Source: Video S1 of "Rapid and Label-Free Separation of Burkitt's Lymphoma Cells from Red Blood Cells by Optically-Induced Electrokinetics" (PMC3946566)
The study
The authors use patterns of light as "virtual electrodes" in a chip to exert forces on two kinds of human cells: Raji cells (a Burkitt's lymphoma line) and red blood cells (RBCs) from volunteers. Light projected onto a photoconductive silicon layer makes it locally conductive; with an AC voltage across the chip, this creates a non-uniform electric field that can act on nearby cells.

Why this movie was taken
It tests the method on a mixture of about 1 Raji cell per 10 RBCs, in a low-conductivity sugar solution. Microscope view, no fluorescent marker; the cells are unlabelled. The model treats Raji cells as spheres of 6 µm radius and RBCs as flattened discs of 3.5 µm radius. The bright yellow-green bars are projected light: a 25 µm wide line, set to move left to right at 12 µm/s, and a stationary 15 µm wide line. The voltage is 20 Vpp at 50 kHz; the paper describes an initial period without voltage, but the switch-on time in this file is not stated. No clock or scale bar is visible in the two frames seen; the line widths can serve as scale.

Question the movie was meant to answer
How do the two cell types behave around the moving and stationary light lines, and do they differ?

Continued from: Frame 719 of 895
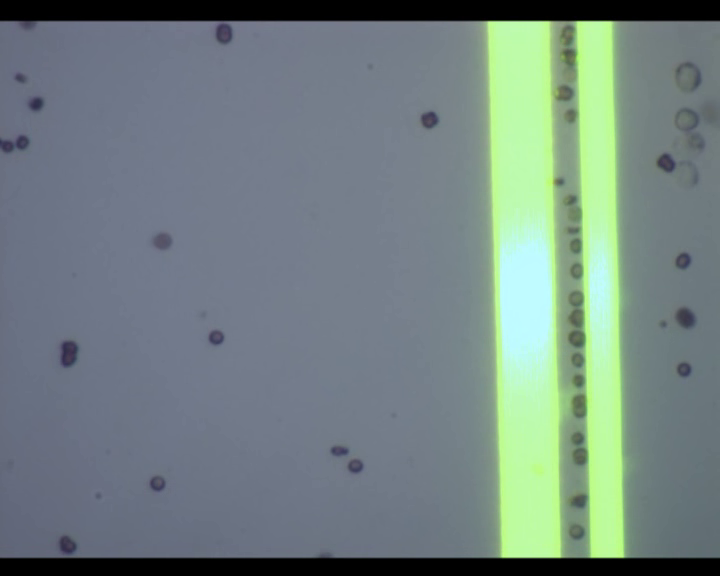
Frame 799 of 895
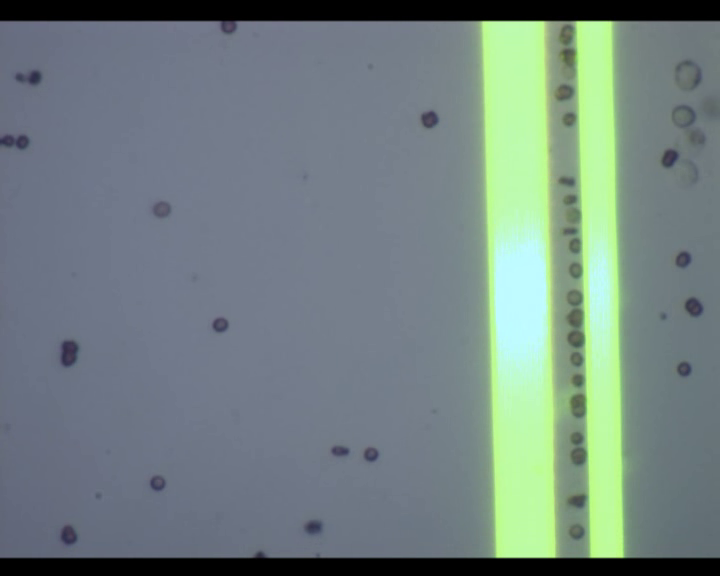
The squeeze eases for the first time: after a long halt, the wide line steps back by about 2 µm late in this interval, away from the narrow line. A rod-like red cell, partly hidden under the wide edge until then, stands clear, its leading end about 4–5 µm further into the corridor. Retreat alone would not advance it, so repulsion from the displaced edge probably pushed it out. Another rod and several column cells shift toward the space by only 0.5–1.5 µm; most keep their places, although this response may be just starting.

Beyond the narrow line, the last escaped red cell refocuses early, perhaps as an overlapping pair, and soon nearly stops. The Raji move only about 1–2 µm and do not return, as expected with the barrier still in place.

Far behind, several cells drift 6–13 µm in the same direction along the line. One sharpens as if settling, while other focused cells stay still. Flow still fits, but some moving cells are also in focus, so surface attachment probably matters as well as height.

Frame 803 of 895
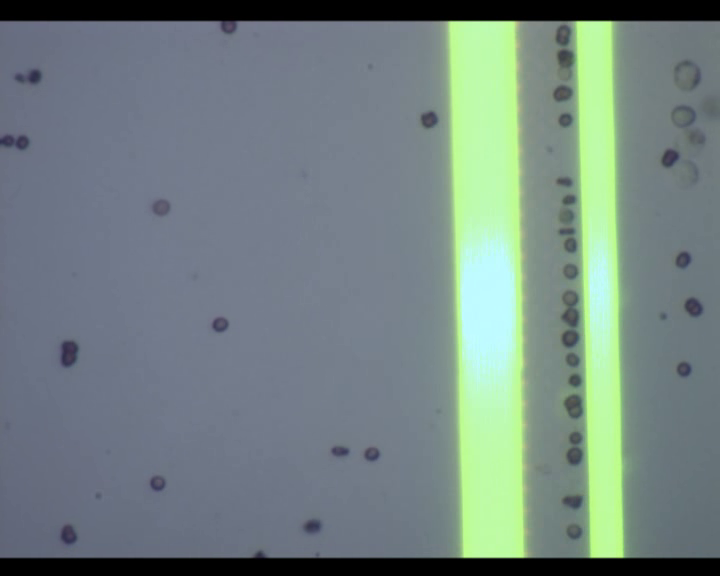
The red cells in the corridor are being released from the squeeze. As the wide line retreats about 12 µm, the gap roughly doubles to about 24 µm, and almost the whole column shifts the same way by about 1–2.5 µm, starting as soon as the line pulls back. Nothing pulls these cells, so the narrow line's repulsion, now less opposed, is probably pushing them toward the weaker field that moves away with the wide line. This shows the narrow line does repel red cells, even though it let others over. They lag far behind the moving edge and remain nearer the narrow line, probably because drag limits them and its force fades with distance.

A pale disc moves most, while rods and some small discs move least, as before. Most keep their order and orientation.

Where a pale red cell had been overrun and held under the light, the uncovered strip shows only a faint outline. It is probably a ghost, a membrane left after the cell lost most of its haemoglobin; strong field, heating or osmotic stress under the line could each have caused this. A red-cell clump behind the line stays still although the edge comes within about 6 µm. The escaped Raji also stay put.

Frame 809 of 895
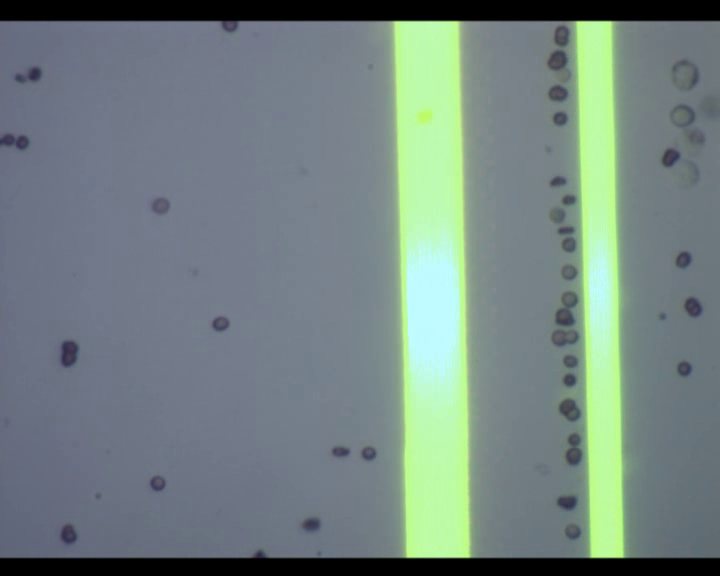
The red cells in the corridor continue to relax away from the narrow barrier, but far more slowly than the wide line withdraws. That line steps back about 23 µm, roughly doubling the gap to about 47 µm, while the column moves only up to about 4 µm. A pale disc moves most again; a rod and a nearby small cell hardly shift. One dark "cell" splits early into two red cells side by side: one moves about 4 µm, its partner almost none. Some dark cells are therefore stacked pairs, whose upper member may have less surface drag.

The retreating line also overruns the red-cell clump behind it, which shifts less than 2 µm and remains faintly visible beneath the light, probably held by surface contact. Farther along, a rounder red cell edges about 1.5 µm away as the line approaches, consistent with repulsion on this side too; its rod-like neighbour stays. The probable red-cell ghost stays where it was uncovered while the intact cells shift, so it may be stuck to the surface; a leaky membrane would also polarise differently. The escaped Raji do not visibly respond.

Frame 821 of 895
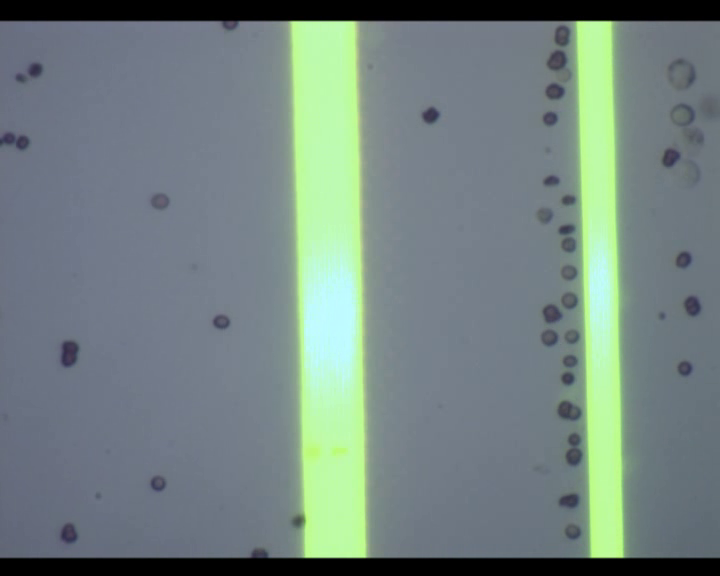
The red cells ahead of the retreating wide line show how differently two neighbours can respond. The line withdraws about 40 µm, several times faster than it advanced. A face-on disc is pushed ahead of the line and slides over an edge-on rod, blurring as they overlap, then goes about 10 µm beyond it before both are overrun. The disc covers about 22 µm, moving roughly three times as fast as the line did when it advanced, so red cells are not always too weakly repelled to keep pace with that line. The rod stays close to where it was. Repulsion probably lifted the disc off the surface, reducing its drag; the rod may be more weakly polarised or held by contact. A darker red cell nearby retreats about 5 µm before the edge catches it.

The previously covered clump emerges in focus after shifting only about 2 µm, mostly as the other edge passes, supporting surface contact.

The corridor column now splits: several cells farther from the narrow line move 3–5 µm away from it, while many closer ones stay put. Repulsion alone should act more strongly on the closer cells, so adhesion or inward flow near the surface may hold them. The escaped Raji shift 1–2 µm at most and remain beyond the barrier.

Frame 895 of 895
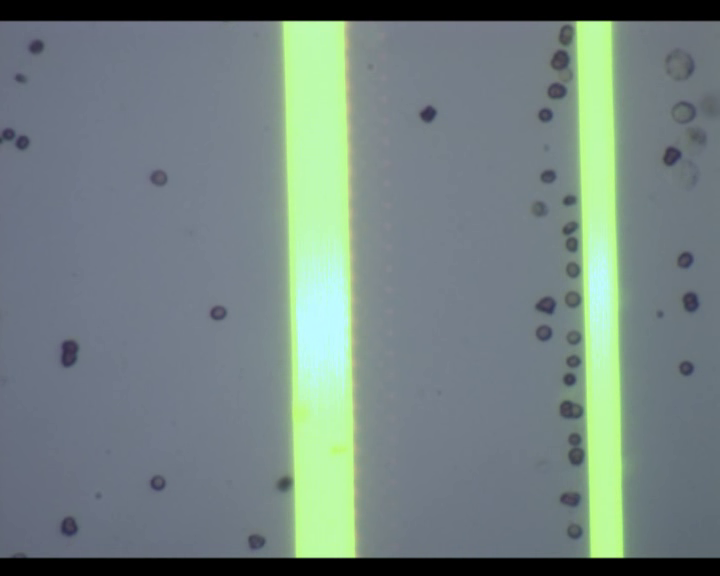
The red cells near the narrow line now split into two groups. After the wide line retreats a final 4 µm and halts, most of the nearest cells edge 1–2 µm toward the narrow line, while those roughly 10 µm or more from it move about 2 µm away. This weakens my explanation that its repulsion alone drove the column's retreat; surface-directed flow or repulsion between the two groups may contribute.

At the wide line's retreating edge, a dark red cell springs clear, blurs, then drifts about 15 µm along the line. The covered disc also reaches that edge and drifts similarly, still trapped under the light, while the rod stays put. Other red cells behind drift 0–9 µm in the same direction, so flow and unequal surface contact fit best. The probable ghost opens from a thin streak into a faint ring about 7 µm across and stays in place, as expected of an emptied, flexible membrane.

The Raji remain beyond the narrow line; one drifts about 3–4 µm and blurs slightly. The movie ends with Raji displaced farther than most red cells, but separation is incomplete: several red cells crossed too.

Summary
Raji cells and red cells polarise in an AC field and are pushed out of the strong field around the light lines, most likely by negative dielectrophoresis working against drag and surface contact. Cells were almost still at first; from about frame 55, just before the wide line moved, red-cell discs began turning edge-on and cells began shifting, so the voltage probably came on then. By frames 201–347 the Raji retreated ahead of the moving line, settling about 28 µm in front of it, while red cells variously kept ahead, lagged or were overrun. From frames 415–531 four Raji and many red cells were squeezed into a column against the stationary line. That barrier then failed for the Raji: one crossed by frame 573, a second slid onto the line's edge by 603, and by 719 that cell, followed as a faint shadow, and the last two had also crossed. Some red cells crossed too. When the wide line retreated (799–895), part of the remaining red-cell column spread back, while the Raji stayed beyond the narrow line. A red cell long held under the light was uncovered as a faint, probably haemoglobin-poor ghost.

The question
Partly answered. Both cell types are repelled, but Raji respond more consistently: all four stayed ahead of the moving line (201, 347, 531), and probably all four ended beyond the stationary one (719, 895). Red cells turned edge-on, moved unevenly and were often overrun; most of those in the corridor stayed there. The stationary line first held Raji, then let them over, probably because they were lifted. The paper's second movie, with fewer Raji per red cell, ends similarly: large Raji-like cells and a few red cells lie beyond the narrow line while most red cells stay in the corridor. The difference fits a force rising with cell volume, but only four Raji were followed here, starting distances differed, several red cells crossed, one red cell moved faster than the line had advanced (821), and identity rests on size and appearance. Blurred cells drifting far from the lines suggest flow also contributed.

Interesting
1. Red cells became rounder. Most cells beside the narrow line were rods at frames 201–347, but only about 2 of 15 at 895. Two cells overrun by the wide line came out round and smaller, about 6 µm across against 7.0–7.4 µm face-on before, and kept that size for hundreds of frames. That fits discs swelling toward spheres, although another overrun cell stayed a rod, and focus affects size. Side-view imaging, osmolarity controls and recorded voltage would test it.

2. Some cells may have leaked. A red cell covered from frame 577 cast an ever weaker shadow and was uncovered after 799 as a faint outline. In other work, electroporated red cells swell, round up and end as haemoglobin-depleted ghosts within seconds (PMC10097772); heating or osmotic stress could also act here. The first escaped Raji, crisp at 603, had less than half the rim contrast of two other escaped Raji at 719, and another ended mottled. Defocus may contribute. Propidium iodide uptake, haemoglobin absorbance and voltage-off controls would test it.

3. Similar red cells responded differently to the same edge: some leapt, while others stayed or were overrun (467, 821). Orientation, stacking, adhesion or membrane differences could matter. The variation is clear, its cause is not. Confocal height tracking on passivated surfaces, with single-cell electrorotation, could distinguish these.

